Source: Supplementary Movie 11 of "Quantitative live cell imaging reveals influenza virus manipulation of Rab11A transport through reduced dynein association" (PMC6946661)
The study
The authors use a dual-view light-sheet microscope (diSPIM) to film and track, in 3D, Rab11A (a host GTPase that marks recycling endosomes) and influenza viral ribonucleoproteins (vRNPs) in living human A549 lung epithelial cells, with and without infection or cytoskeletal drugs.

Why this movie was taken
It is the two-colour part of the work. A549 cells stably expressing GFP-Rab11A were infected with influenza A/WSN/33 (H1N1) carrying an mRuby-tagged polymerase subunit PA, used as a stand-in for vRNPs. Three panels show the same cross-section through the volume: GFP-Rab11A (green, left), PA::mRuby (magenta, middle) and the merge (right; overlap looks white). The two colours were acquired one after the other, about 2.8 s between volumes, at 37 °C. The printed clock runs from 0 to about 193 s. Scale bar 2 µm. The time after infection is not stated for this movie.

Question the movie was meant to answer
Within one infected cell, how are the Rab11A and PA signals distributed, and how do they move relative to each other over time?

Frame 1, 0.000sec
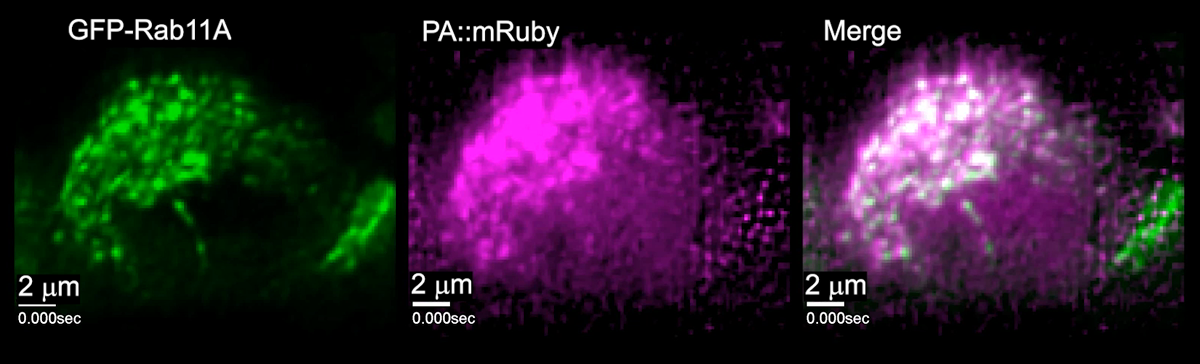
This infected A549 cell is probably assembling the influenza genome on host Rab11A membranes. GFP-Rab11A marks recycling endosomes, which normally carry cargo to the plasma membrane along microtubules, with help from actin. Influenza copies its eight RNA segments in the nucleus and exports them as vRNPs. From other work, the PB2 part of the polymerase binds Rab11A directly [PMC8906434], though electron microscopy of WSN-infected A549 cells puts Rab11 and vRNPs on tubulated ER and coated vesicles instead [PMC5680169]. PA::mRuby reports the polymerase, so it marks vRNPs but also any PA not yet built into them.

Here the cell already looks past nuclear export. Its dome over a flat base suggests a side-on section, so the crowd of Rab11A puncta and clumps probably lies on the apical side of a Rab11A-poor nucleus. PA is strongest in that same cytoplasm, although it is too saturated there to resolve single carriers. Weaker, diffuse PA fills the presumed nucleus, consistent with polymerase still being made into vRNPs there. A thin Rab11A strand crosses this region, perhaps a tubule in a nuclear fold, with little matching PA. The neighbouring cell has Rab11A but almost no PA, so it is probably uninfected or early in infection.

Overlap alone does not prove attachment; the test is whether the two signals move together.

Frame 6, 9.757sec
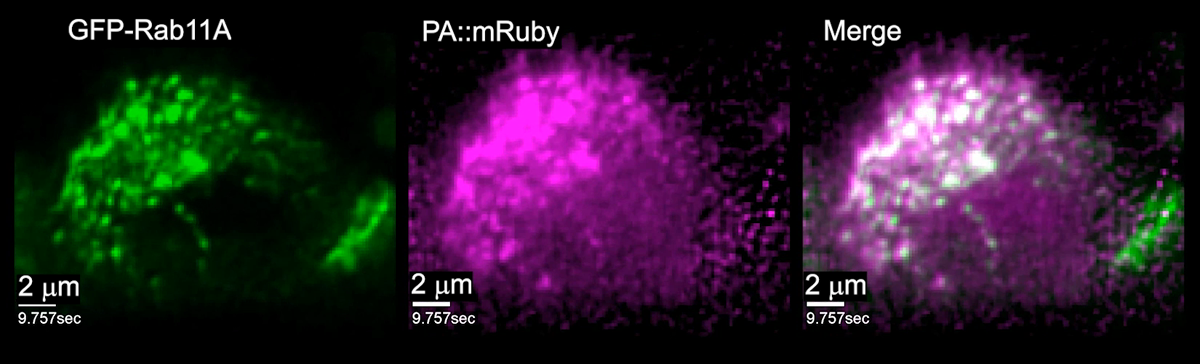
Rab11A carriers are shifting locally while the infected cell keeps its overall layout, with a dense Rab11A- and PA-rich cytoplasm capping the nucleus. The clearest motion is on the strand crossing the presumed nuclear region. Its line stays put, but the Rab11A on it rearranges: one punctum holds near the upper end while an elongated piece shifts about 1–2 µm away from the main cluster, ending as a brighter spot at the far end. A fainter tail piece lies just beyond it, toward the cell base. That looks more like carriers or tubule membrane moving along a fixed track, probably a microtubule, than a rigid filament drifting.

PA travels with this membrane: faint PA marks the moving piece at about 4–6 s and a clear spot coincides with the far end by 10 s, so the strand does carry PA and probably vRNPs. The large clump beside the nucleus becomes more compact in both signals, suggesting membranes drawing together or rotating. Below the nucleus a PA-rich spot brightens together with a dimmer Rab11A punctum in the same place, probably a shared carrier entering this plane.

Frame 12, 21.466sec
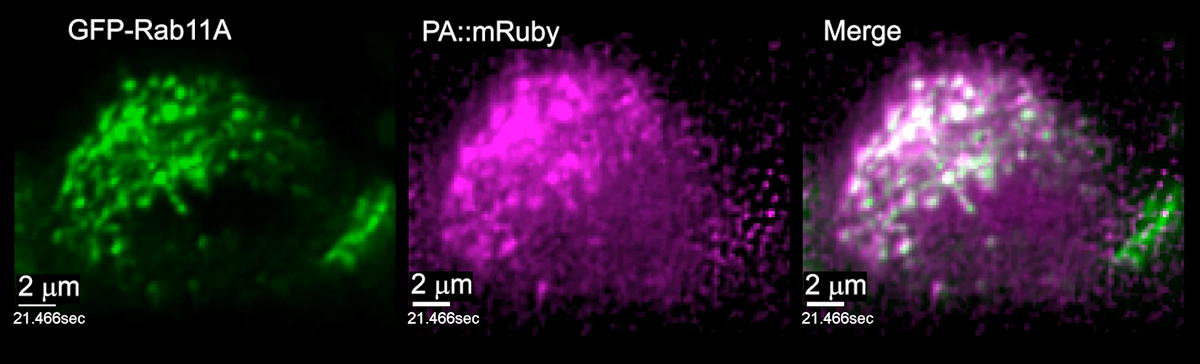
The Rab11A compartment loosens beside the nucleus, and PA loosens with it. The compact clump of the last note loses its PA peak first, within one volume (about 3 s). Over the next 10 s its Rab11A spreads into smaller puncta and short rods, with PA still patchily among them. So that compaction was transient. The two signals breaking up in the same place fits vRNPs riding on, or clustered with, Rab11A membrane, probably as carriers separate or a tubulated endosome divides. Part of the clump leaving this plane could look similar.

The strand also breaks up. Its far spot stays as a dimmer dot that keeps its PA, while the faint tail piece beyond it moves on about 1.2 µm toward the cell base in 12 s, roughly 0.1 µm/s. That is slow for a motor run and could be a halting carrier. The punctum at the near end becomes a rod about 1–2 µm long joined to the main cluster, with a weak PA spot at its tip. The spot below the nucleus persists in both signals, bright in PA and modest in Rab11A, so it is neither noise nor PA free of Rab11A; its membrane may simply be heavily loaded.

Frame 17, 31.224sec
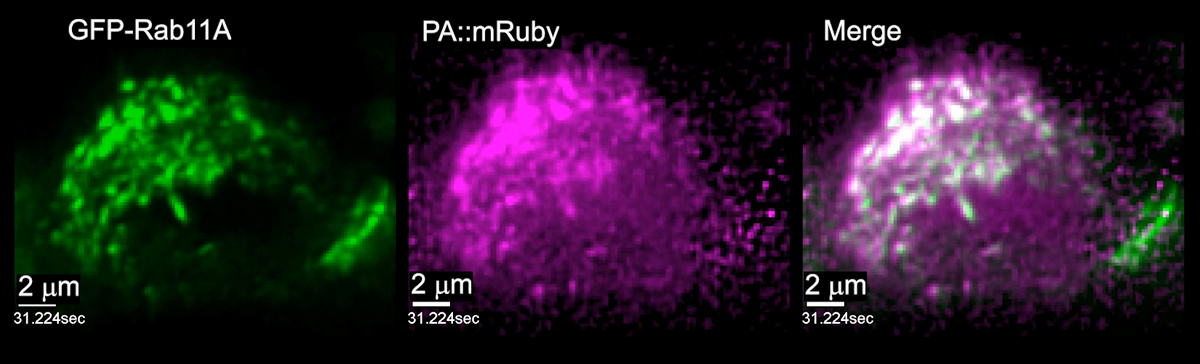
The strand's remaining rod now looks like a Rab11A carrier holding PA. Over about 10 s it brightens into a rod about 1–1.5 µm long, its far end advancing less than 1 µm, while a dimmer stem still links it to the perinuclear cluster. From about 25 s PA forms a matching rod in the same place and orientation, and it stays with the Rab11A. This strengthens the case for vRNPs attached to this membrane. The slow, short advance suggests a tubule extending, perhaps on a microtubule, rather than a sustained motor-driven run.

The strand's far dot also survives. It stays within about 0.5 µm and lengthens into a short streak, with PA in the same place throughout, so it is another piece of membrane that keeps its PA rather than a new arrival.

Beside the nucleus, the clump's PA briefly stays compact, then spreads and dims as Rab11A there remains a patchy mesh, consistent with carriers separating or leaving this plane. The PA-rich spot below the nucleus weakens at about 25–29 s and recovers by 31 s while its Rab11A hardly changes, so the dip is probably a brief tilt or noise rather than loss.

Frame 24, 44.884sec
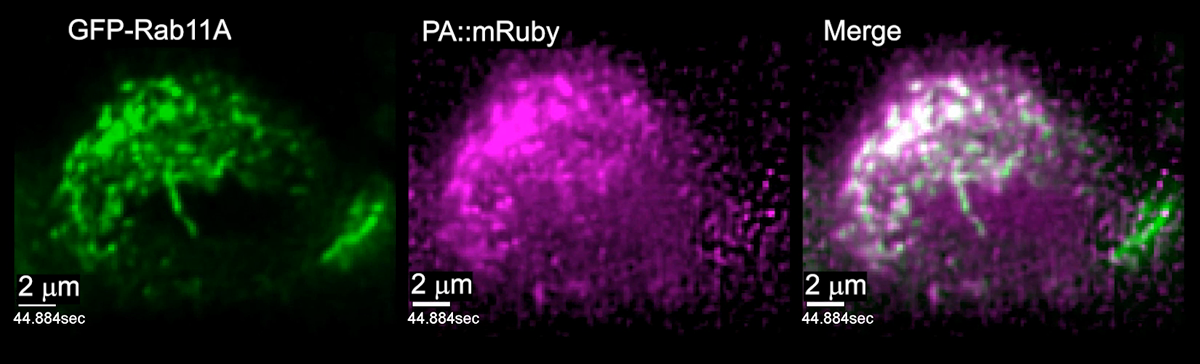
The Rab11A rod lengthens into a thin strand about 3–4 µm long, rooted in the perinuclear cluster. Its far end advances only about 1 µm in 14 s, and the rest of the gain comes from Rab11A filling the stem behind it. Slow extension with a persistent connection favours a membrane tubule being drawn out, probably along a microtubule, over a free carrier.

Farther along nearly the same line, a separate carrier leaves. The strand's old far streak holds until about 37 s, then rounds up and moves roughly 2 µm toward the cell base by 45 s, about 0.25 µm/s. PA goes with it through 41 s and more faintly at 43 s, then sinks into noise. This is the clearest short co-transport so far, slower than the 1.45 µm/s average of vRNP runs in MDCK cells [PMC3120830].

PA lengthens with the rod until about 39 s, then drops to about half by 41–45 s but remains detectable along it. The vRNPs may be spread more thinly as the tubule stretches, or part may have left this plane. So PA per length of Rab11A membrane varies, though this does not show vRNP release.

Along the nucleus's flank, PA puncta still follow the curved Rab11A network.

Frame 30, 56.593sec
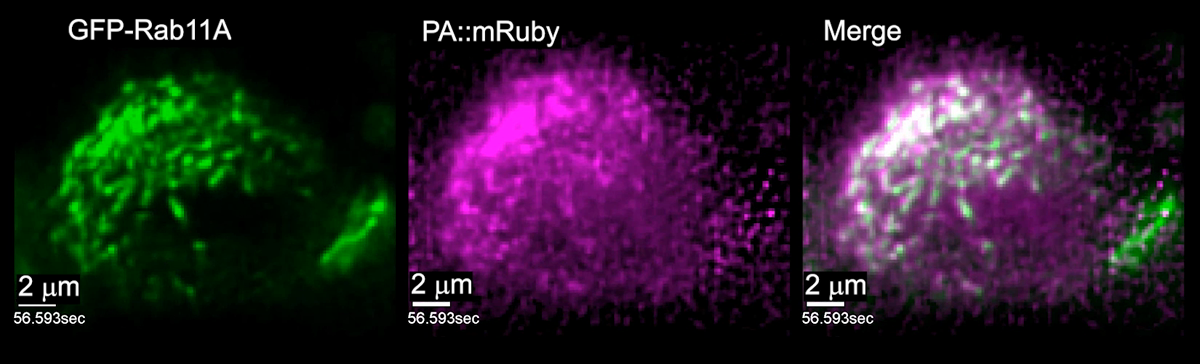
The thin Rab11A strand comes apart, as expected if a stretched membrane tubule divides. It stays continuous until about 47 s, then thins in the middle and at its junction with the perinuclear cluster. By 51 s it has become a rod and a separate punctum, joined at most by a faint thread. The far end advances just under 1 µm during the split and then stops, so a brief motor pull along a microtubule may have strained the tubule until it severed. The rod then shortens to about 1 µm from its cluster-facing end, which suggests membrane retracting or tilting out of plane. Two adjoining carriers separating would look similar.

PA goes mainly with the rod. A PA rod of matching position and orientation strengthens there as the split happens and is plain at 51–57 s, while the far punctum keeps a weaker PA signal, above background but close to noise. If the split is scission, both pieces may inherit vRNPs, most of them on the cluster-side piece.

Along the nuclear margin, a branched Rab11A network also resolves into separate rods and puncta by 57 s. PA there is patchier than Rab11A, with few equally sharp rods, while the densest cluster remains rich in both signals. The compartment is remodelling mainly at its edge.

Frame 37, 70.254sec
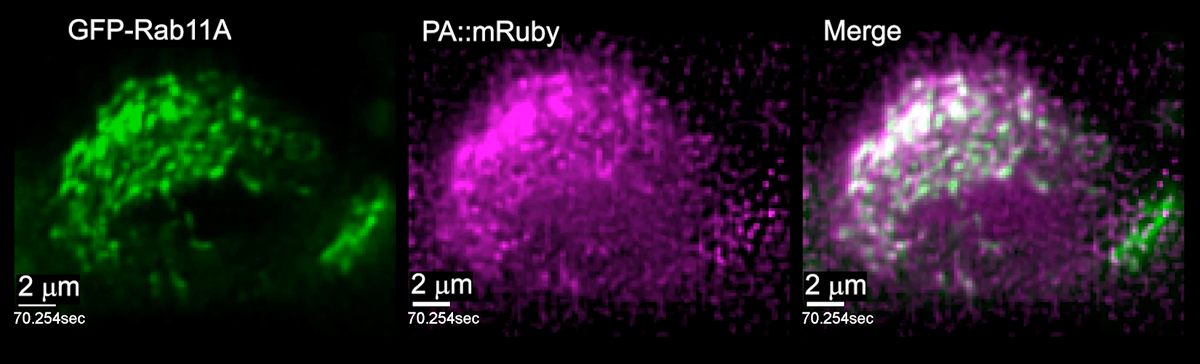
The perinuclear Rab11A compartment takes back most of the membrane left by the divided strand, and PA returns with it. The rod holds nearly still until about 62 s, with a bright matching PA rod. Its bright part then withdraws roughly 1 µm to the cluster by 68 s, and the PA patch shifts the same way and fades into the cluster, so this piece keeps its PA to the end. It leaves a thin Rab11A tail that breaks into faint fragments with almost no PA, one of which shifts outward by about 0.5 µm in the last step. Opposite movements along one line suggest a tubule recoiling after scission, or opposing motors on a microtubule; rotation out of plane is also possible. The far punctum stays put and elongates sideways, with weak PA on it, so it is no longer moving with the rod.

Along the nuclear margin, the separate rods give way to a continuous mesh with long strands parallel to the nucleus. The last note's separation there was therefore temporary, whether through fusion or carriers crowding together. PA also gathers more clearly in this band, in places as a hook matching Rab11A, but elsewhere only patchily. Shared residence in the cluster persists.

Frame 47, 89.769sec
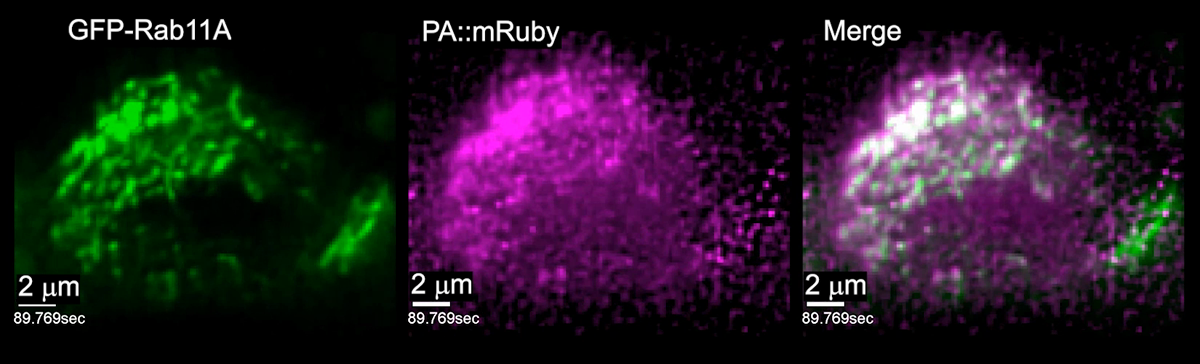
The Rab11A compartment gives up its last strand over the nucleus, whose stranded pieces move away from the cluster rather than back to it. The near fragment drifts outward along the old line, about 1 µm from 70 to 80 s, until it meets the sideways piece. By 82 s this membrane has become two spots that part company. One runs about 1.5 µm or more toward the cell base between 82 and 90 s, roughly 0.2–0.3 µm/s. The other shifts about 1 µm to settle below the nucleus as a short streak. PA goes mainly with the second, staying on it as it moves, while the running spot has little above noise. So sister pieces of one membrane may carry unequal loads, although the split itself could be two carriers that had been touching.

Along the nuclear margin, Rab11A draws into long strands parallel to the nucleus by about 84 s, then breaks into shorter pieces by 90 s. This repeated joining and splitting suggests tubules remodelling, or carriers lining up on shared tracks. PA in this band remains patchy.

Nearer the base, streaks become compact Rab11A spots with matching PA. Some tiny PA specks with little Rab11A stay fixed throughout; these could be camera artefacts, so they are weak evidence for vRNPs off Rab11A.

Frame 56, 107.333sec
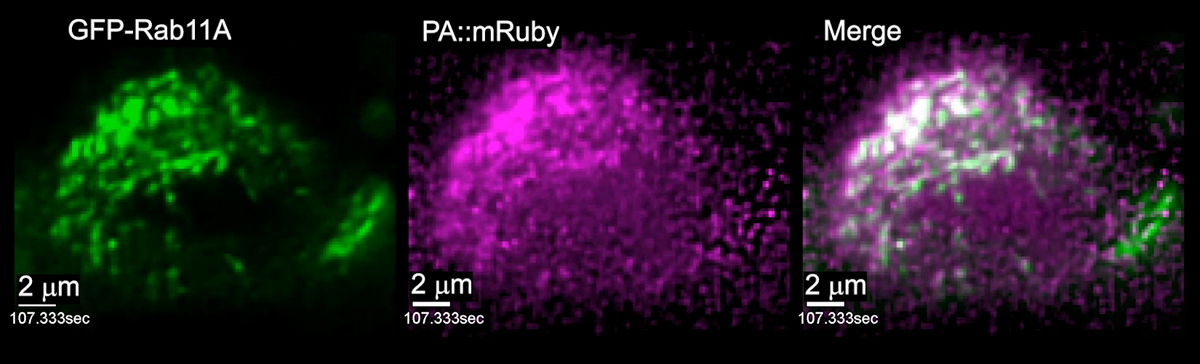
The Rab11A compartment rebuilds a long strand along the nuclear margin, within an otherwise stable perinuclear cluster. A short rod there lengthens and thickens until about 98 s, then opens into a hairpin about 1–1.5 µm across by 101–105 s. Rab11A extends toward it from the cluster side, and by 107 s they form one nearly continuous strand about 3–4 µm long with a hooked end. The hook suggests flexible tubular membrane, bent or pulled at two points, rather than carriers lined up on one straight track. Two crossing tubules, or tubules touching without fusing, would look similar.

A thin tubule projecting over the nucleus keeps its place until about 105 s, with its tip brightening and only weak PA on it. By 107 s the tip is a separate punctum, consistent with scission, though tilting of the middle out of plane is possible.

PA strengthens along part of the margin strand and patchily overlaps it, but forms no matching hairpin. Below the nucleus, the streak left by the earlier split creeps less than 1 µm farther from the old strand's line and rounds into a spot by 107 s, with PA on it in most volumes, so a slow, isolated carrier still shows both signals moving together.

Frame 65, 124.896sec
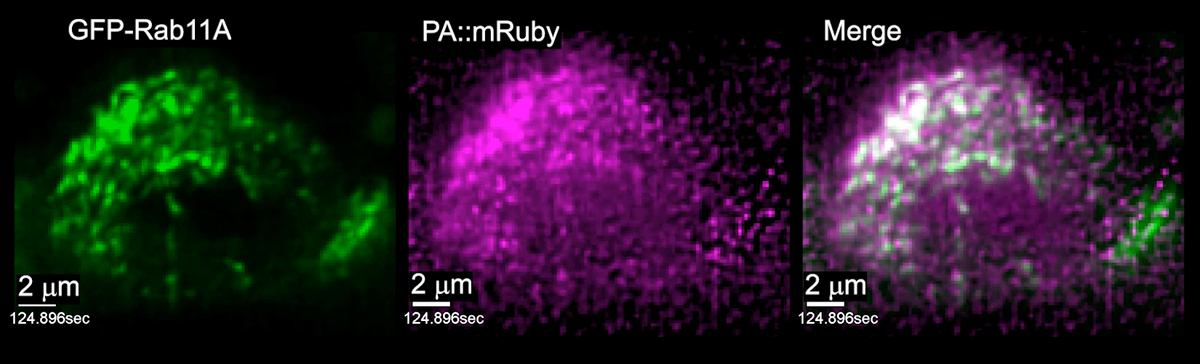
The Rab11A compartment remodels along the nuclear margin while its dense core barely moves. The hooked strand falls apart: its hook separates by 109 s, and Rab11A concentrates at the opposite end by 113–117 s. That bright end opens into a V, a small loop-like piece forms beyond it, and by 125 s they join as a new arched strand about 3 µm long. Such turnover suggests tubules repeatedly joining and dividing, though carriers crossing this plane could look similar.

The apparent scission over the nucleus at 107 s was not lasting: tip and tubule form one rod again by 109 s. Its tip advances less than 1 µm, then pulls back slightly, while its base clears the cluster by about 117–121 s. It probably detached at its root, unless the link left this plane. PA builds up on this rod, from barely above the diffuse nuclear signal at 107–109 s to a clear excess by 121–125 s, so it probably carries vRNPs; the gain may be loading, or membrane with vRNPs coming into this plane.

PA near the margin stays patchy. At the cluster's lower edge a Rab11A punctum dims by 117 s, but the PA speck beside it does not move or change with it, so that pair is not good evidence for a shared carrier.

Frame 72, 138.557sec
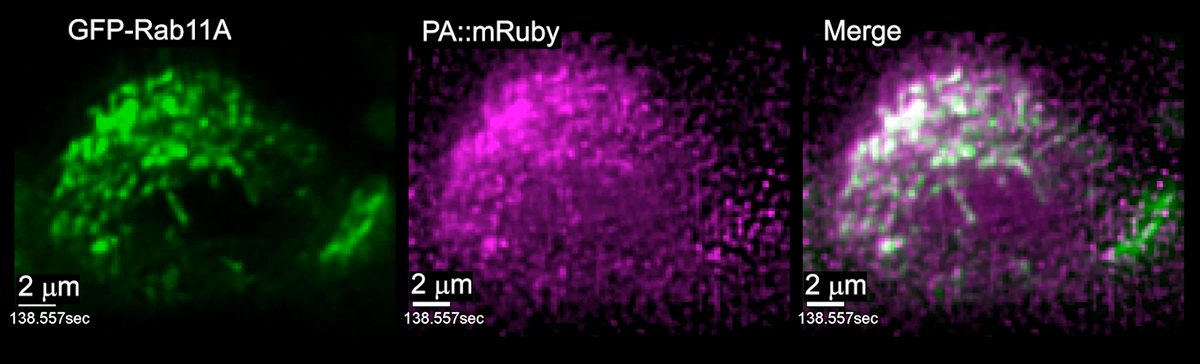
The Rab11A membrane over the nucleus grows again, and PA stays on it. The rod holds at just under 1 µm until about 129 s, then lengthens to nearly 2 µm by 138 s. Most of that gain comes from its far end, which advances less than 1 µm, while its cluster-side end hardly moves. One fixed and one advancing end suggest a tubule being drawn out, perhaps along a microtubule, though tilting into this plane would look similar. PA forms a spot on the rod from the start of this interval, takes on its slanted shape at about 135–137 s, and by 138 s is spread more faintly along the longer rod. Its persistence through the extension supports vRNPs on this membrane; the late thinning fits the same PA stretched over more tubule.

At the nuclear margin, the arched strand lasts until about 129 s, then splits by 133 s into two thicker clumps that are still separate at 138 s. At the cluster's lower edge, Rab11A puncta gather into a bright spot with matching PA, which persists, consistent with shared carriers clustering. A fixed PA speck beside it is separate and does not account for the match.

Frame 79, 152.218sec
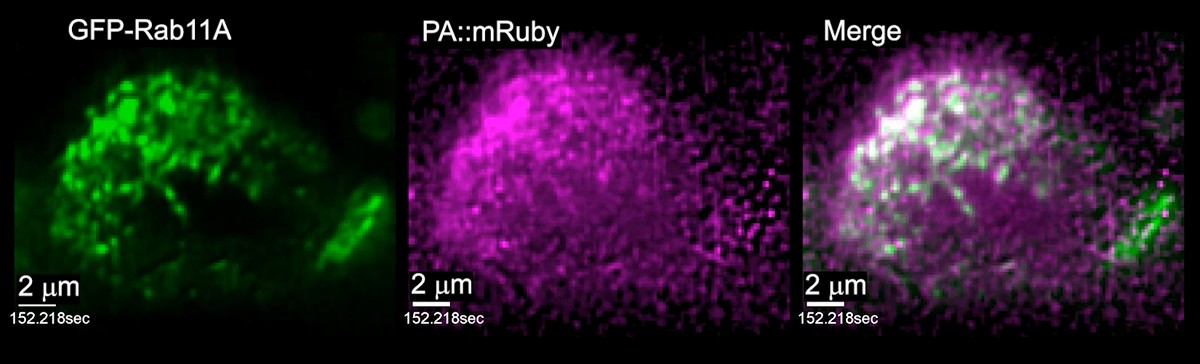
The tubule over the nucleus beads rather than simply extending. By 140 s its even rod has become a bright far punctum on a thin strand reaching the cluster. A gap opens between them by 144 s, but the punctum then drifts about 0.5 µm back toward the near piece, and by 150–152 s they form a beaded rod again. Return along the same line suggests Rab11A membrane pearling on a thin, unseen tether that pulled the bead back. Complete scission followed by renewed contact is also possible. PA gathers at the far bead from 140 to 148 s and comes back with it by 150 s, so the vRNPs appear to ride this bead out and back rather than staying on the thin strand.

At the nuclear margin, the two clumps open into branched and looped strands by 144 s, then break into shorter pieces, one of them pointing over the nucleus.

At the cluster's lower edge, the shared spot stays bright in Rab11A while its PA falls sharply after about 146 s. PA may be leaving that membrane or moving out of plane, though a noisy PA channel makes this tentative. Below the nucleus, the compact Rab11A spot with PA stretches into a streak and starts to shift back toward the strand's line.

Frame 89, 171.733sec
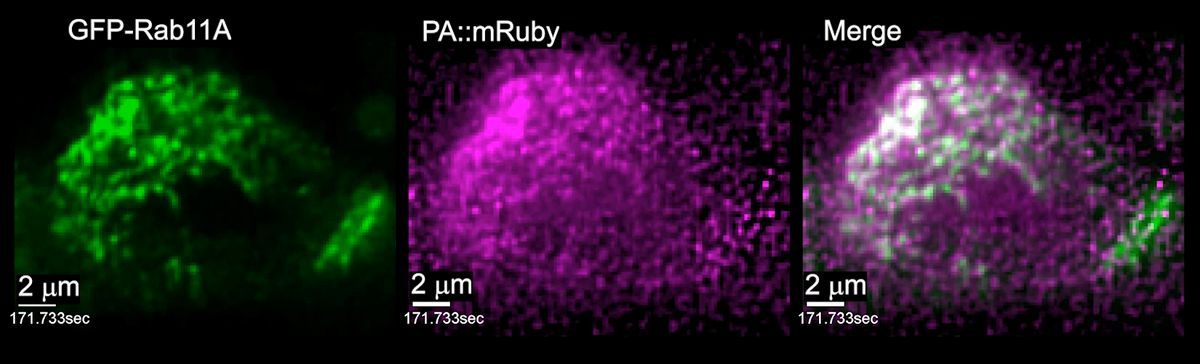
The Rab11A membrane over the nucleus is absorbed into a longer arch continuous with the nuclear margin. The beaded rod stays nearly still until about 158 s. Its base then bends toward a row of Rab11A puncta, and by 166–168 s the two form a smooth curve about 4–5 µm long. The far end hardly moves during this, so the change is at the root: flexible tubules fusing, or touching end to end, rather than a carrier running outward. By 172 s the arch is a chain of beads, and its tip has withdrawn about 0.5 µm, consistent with pearling and recoil, or tilt out of plane. The arch runs along the edge of a rounded, slightly brighter region beside the darkest nuclear area, so this membrane may lie in a groove between nuclear lobes.

PA is clearly concentrated on the outer part of this membrane until about 164 s and more weakly afterwards, so vRNPs probably stayed with it while it joined the arch. Along the nucleus's far shoulder, separate rods also give way to a longer strand with only patchy PA.

The dense cluster remains rich in both signals. Below the nucleus, the Rab11A streak slides nearly 2 µm back toward the arch's line by 170 s, about 0.1 µm/s, with noisy PA near it, and a faint Rab11A thread appears between the arch tip and the base.

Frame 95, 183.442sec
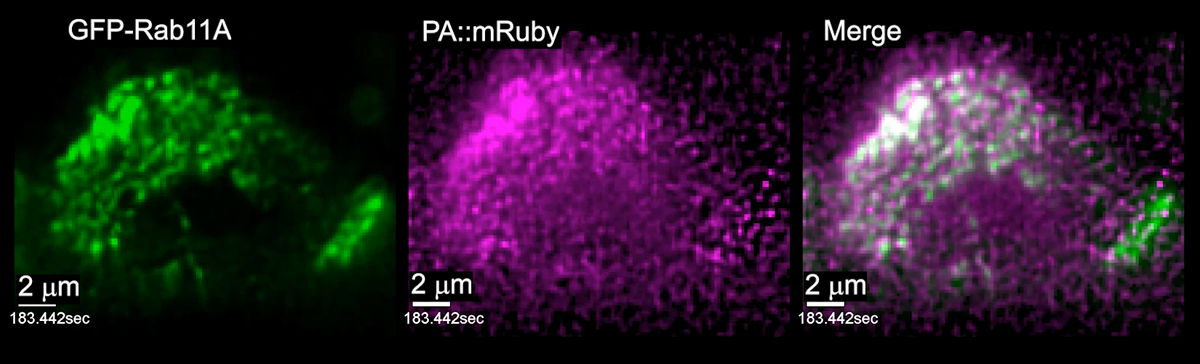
The arch over the nucleus comes apart again, leaving its tip stranded. The bridge to the nuclear margin thins by about 177 s, and by 180 s a single Rab11A punctum remains near the former tip, consistent with tubule scission there. By 183 s a thin, beaded strand roughly 2 µm long reaches farther over the nucleus, down to a spot near the cell base. A faint thread already lay along that line at 174–180 s, so Rab11A is probably filling or drifting along a standing track or tubule, although tilting into this plane could also brighten it. PA, which still marked the arch until about 178 s, shows no clear match to this thin strand.

The dense cluster, usually the most stable part, also reshapes. From about 177 s its Rab11A draws out along the cell's outer flank, and by 183 s it forms a zigzag band about 3–4 µm long. PA takes up much the same bent outline in step with it, so the shared region lengthens in the merge. Both signals redistributing together supports vRNPs residing on or among these membranes, although saturation hides individual carriers and rotation of the whole cluster could look similar.

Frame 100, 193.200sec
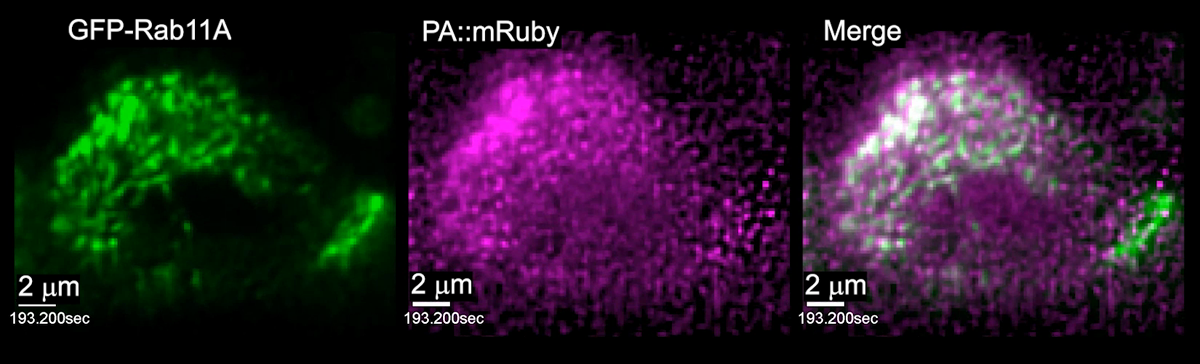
The Rab11A cluster breaks its zigzag band apart, so that shape was another short-lived arrangement. By about 185–189 s the membrane has gathered into a thick rod and a separate clump with a gap between them, and at 193 s both remain, with smaller pieces trailing along the same outer flank. PA stays concentrated there but bridges the gap more than Rab11A does, so vRNPs probably remain with this membrane pool as it reshapes, or PA is too saturated and blurred to show the gap.

The strand over the nucleus dims and shortens from about 185 s, leaving one Rab11A punctum by 193 s, through breakage or tilt out of plane. PA on it is no longer distinguishable from the diffuse nuclear signal. Along the nuclear margin, Rab11A draws into short oblique rods, some pale in the merge, but PA forms no equally sharp rods.

Bright PA specks near the neighbouring cell hold fixed positions, which strengthens the case for camera artefacts. Overall, the movie shows persistent shared residence in the cluster and PA that repeatedly moves with Rab11A on tubules and isolated carriers over about 0.5–2 µm, rather than long co-transport runs.

